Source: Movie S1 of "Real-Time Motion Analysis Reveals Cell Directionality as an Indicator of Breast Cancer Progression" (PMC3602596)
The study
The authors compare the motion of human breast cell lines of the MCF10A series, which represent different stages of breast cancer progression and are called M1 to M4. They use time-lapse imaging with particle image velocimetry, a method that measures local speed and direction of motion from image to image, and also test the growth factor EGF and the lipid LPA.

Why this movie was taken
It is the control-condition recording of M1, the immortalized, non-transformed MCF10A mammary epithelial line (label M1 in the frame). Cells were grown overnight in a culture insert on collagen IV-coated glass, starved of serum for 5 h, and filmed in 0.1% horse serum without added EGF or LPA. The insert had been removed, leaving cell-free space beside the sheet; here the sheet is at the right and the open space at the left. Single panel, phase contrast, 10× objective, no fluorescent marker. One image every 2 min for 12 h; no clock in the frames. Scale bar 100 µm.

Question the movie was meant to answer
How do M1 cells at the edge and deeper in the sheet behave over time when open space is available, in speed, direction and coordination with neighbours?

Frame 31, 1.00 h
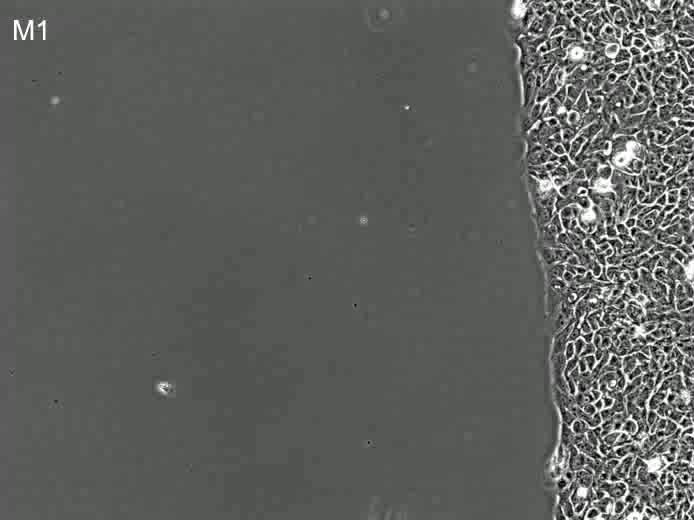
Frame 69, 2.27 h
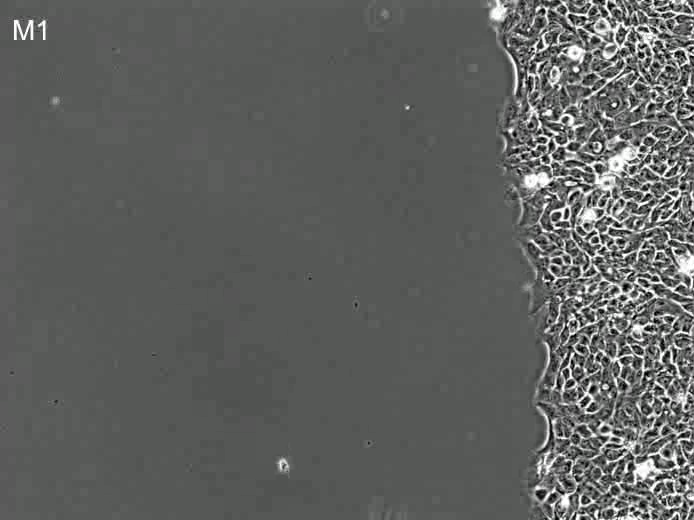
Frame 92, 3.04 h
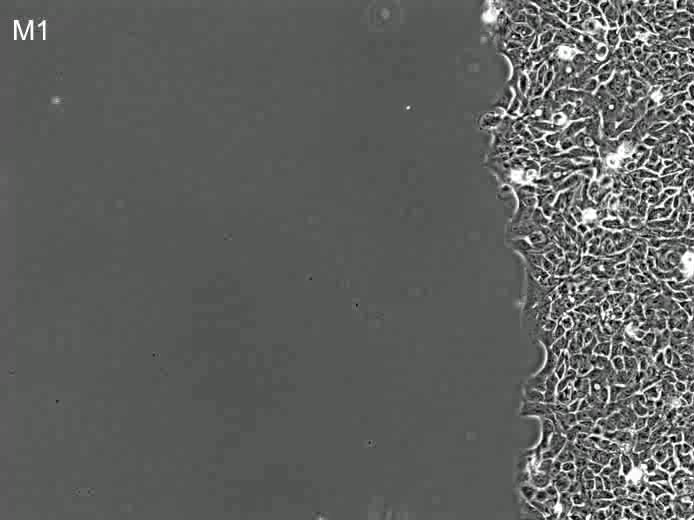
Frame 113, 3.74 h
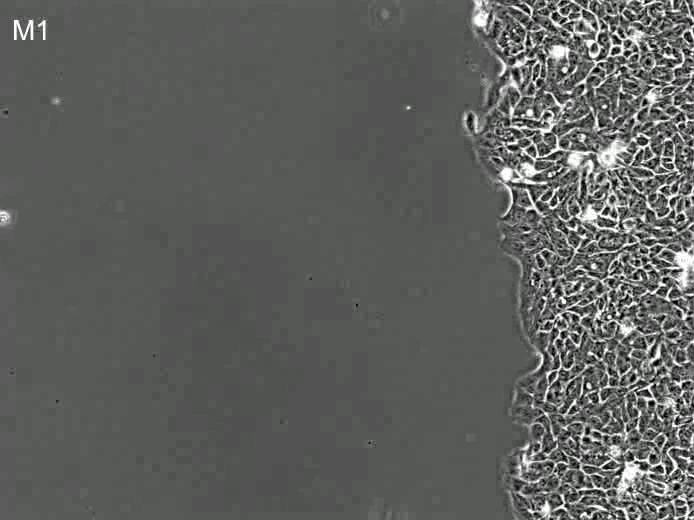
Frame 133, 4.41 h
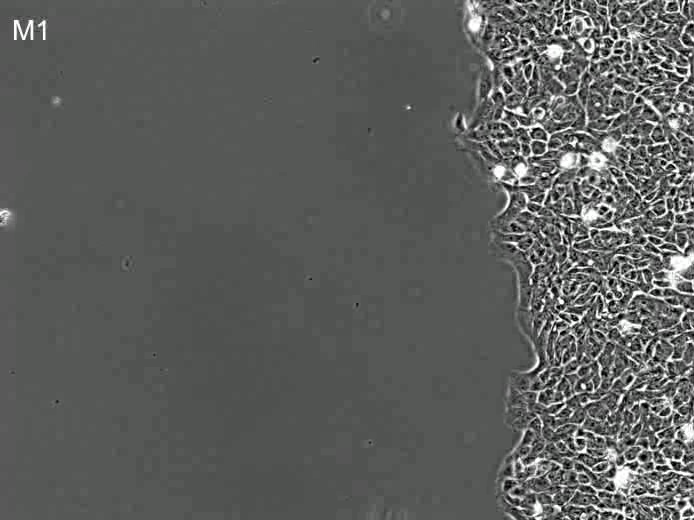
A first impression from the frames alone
A ring-like rounded cell persists for about 4.5 h, turns granular, and a large flat cell with a ring around its nucleus then occupies the same moving position. Seen: a bright-rimmed ring with a dark centre is present from about 1.0 h to 5.5 h and moves outward with the layer. At 5.8-6.2 h it becomes irregular and granular. From about 6.9-8.3 h a broad flat cell with a conspicuous nucleus lies on the same continuous track, and by 10.3 h it shows concentric outlines. The notes describe the ring and the flat cell separately and do not link them. Known: ordinary mitotic rounding usually lasts well under 2 h, and MCF10A cells can form cell-in-cell structures by entosis. Inference, with low confidence between options: mitotic arrest followed by slippage into a large, possibly tetraploid cell; a neighbour engulfing and digesting a dying or entotic cell; or a loosely held cell that re-entered the layer. Any of these would be unexpected in a simple migration control.

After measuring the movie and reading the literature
Round cell body collapses, leaving a lump behind
At one site in a sheet of normal-like breast cells, a small round body kept its shape for almost five hours, fell apart in about ten minutes, and about an hour and a half later a bright-centred lump lay at the same moving spot, beside the ordinary nucleus of a flat cell; whether the two are the same object is not shown.

What is missing comes first. No label, z-stack or DNA measure exists, so cause and mechanism are untested, and the object's centre was interpolated, not tracked, from 5.9 to 7.1 h. Everything below concerns 1 site in 1 movie.

The round body is real. In the first 40 min the site shows a diffuse patch with a bright centre. Between about 0.67 and 0.94 h a dark-centred ring about 21 µm across forms gradually, and it keeps strong contrast from 1.0 to 5.6 h while riding 77 µm outward with the sheet. At 5.65 h it is intact; within about 10 minutes it opens on one side and breaks into bright lobes, and by 6.3 h little contrast is left, apart from a short brightening at 6.8 h. Sheet sharpness is steady, so this is not global refocusing. An abrupt bright-to-dark inversion in my trace at 0.7 h was produced by a change of tracking mode and is withdrawn.

A refractile dot and a group of granules stay beside the site through the collapse. From 7.1 h a bright dot appears there, with shifting granules, and by about 7.9 h it sits inside concentric outlines lasting to about 11 h. That it comes from the ring is inferred from these landmarks.

The first reader took the concentric figure for a ring around the flat cell's nucleus. It is not: a normal nucleus with dark nucleoli lies about 30 µm away, apparently within the same outline. This removes the main sign of a giant tetraploid nucleus. Whose nucleus it is could not be traced back past about 6.8 h.

Two readings lead. A compact cell or corpse was held by a neighbour and reduced to a remnant (about 40%), or one cell compacted for hours and re-spread carrying an inclusion (about 30%). The body beside a normal nucleus favours the first; the rim apparently merging into a lens-shaped cell's edges favours the second. Another compact cell persists for most of this film, so long compaction alone is not remarkable.

The full sequence appeared in 0 of 4 other movies; partial rings appeared in 2 of 4. The source text passages and the three figures opened do not discuss it; Fig. 4 and others were judged by caption. Staged breakdown in adherent monolayers, hours-long inner-cell survival and release in MCF10A are already reported. At most this is one undemonstrated case of a known kind.

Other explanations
1. One living cell, perhaps with a refractile inclusion, compacts, stays compact in the crowded sheet and re-spreads. About 30%. For: rim seems to continue into cell edges; bright-centred patches before and after; another dark, bright-rimmed compact cell near (636,411) persists for most of the film. The adjacent nucleus could be this cell's own. Against: concentric remnant beside a separate nucleus; breakup into lobes in about 10 min.

2. Debris or dead cell on top of the sheet, moving in height. About 10%. For: concentric outlines around a bright centre can come from an out-of-focus sphere. Against: constant sheet sharpness, and ring borders joined to cell borders. A local height change cannot be excluded.

3. Released or reinserted inner or loosely held cell. About 8%. For: release of 12-18% of inner cells in MCF7/MCF10A is reported. Against: no exit seen.

4. Two unrelated objects in succession at one site. About 7%, because 1.2 h of track is interpolated. Against: landmarks stay beside the site.

5. Mitotic arrest and slippage. About 5%. For: rounding longer than ordinary mitosis (background knowledge; my attempt to measure a mitosis here failed). Against: no chromosomes or division seen, no antimitotic drug, and the supposed ringed nucleus is not a nucleus. From Fig. S2A (about 30 events per h per cm²) and my estimate of about 2.2x10^-3 cm² of sheet, about one division is expected in the film (inference).

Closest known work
NEAREST: PMC9102690 (opened by search terms), review of entosis: staged breakdown of the inner cell in adherent monolayers by phase contrast and SEM (Garanina et al.), inner-cell survival of 12 h or longer, escape in MCF7/MCF10A, LPA-promoted entosis in MCF10A. Same: MCF10A and a round-to-irregular-to-remnant sequence. Differs: identity is established there; here one unlabelled object. Left as new: at most one possible example in an unstimulated, migrating M1 sheet, not demonstrated.

PMC10907354 (opened by search terms), review: 12-18% of inner cells released in MCF7/MCF10A; entosis under glucose starvation, unlike the 5 h serum starvation here.

PMC5505699 (opened): mitosis-driven adherent entosis in Cdc42-depleted 16HBE cells, most inner cells dying within 20 h. Differs: depleted bronchial cells and a mitotic origin.

PMC5601622 (opened): entosis as a response to glucose or total starvation.

PMC11390485 (abstract only): epithelial cells as non-professional clearers of neighbouring corpses, hair follicle.

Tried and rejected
First ring template search jumped between cell borders; replaced by a continuity-constrained tracker. An apparent one-frame bright/dark inversion from that tracker is withdrawn: it falls where tracking modes were switched. Global defocus and repeated frames rejected. The ring search across movies also returned cell borders, debris and frame labels, so its counts are not used as frequencies. A normal-mitosis duration control in M2 failed. A suspected reinsertion analogue at (607,182) was not convincingly one cell when followed. Tracing the nucleus beside the later body back before 6.8 h was ambiguous: a nucleus about 25 px right of the ring at 4.5-6.5 h may belong to a different cell beyond a diagonal border seen at 6.7-7.1 h. Continuous tracking through frames 176-213 was not achieved.

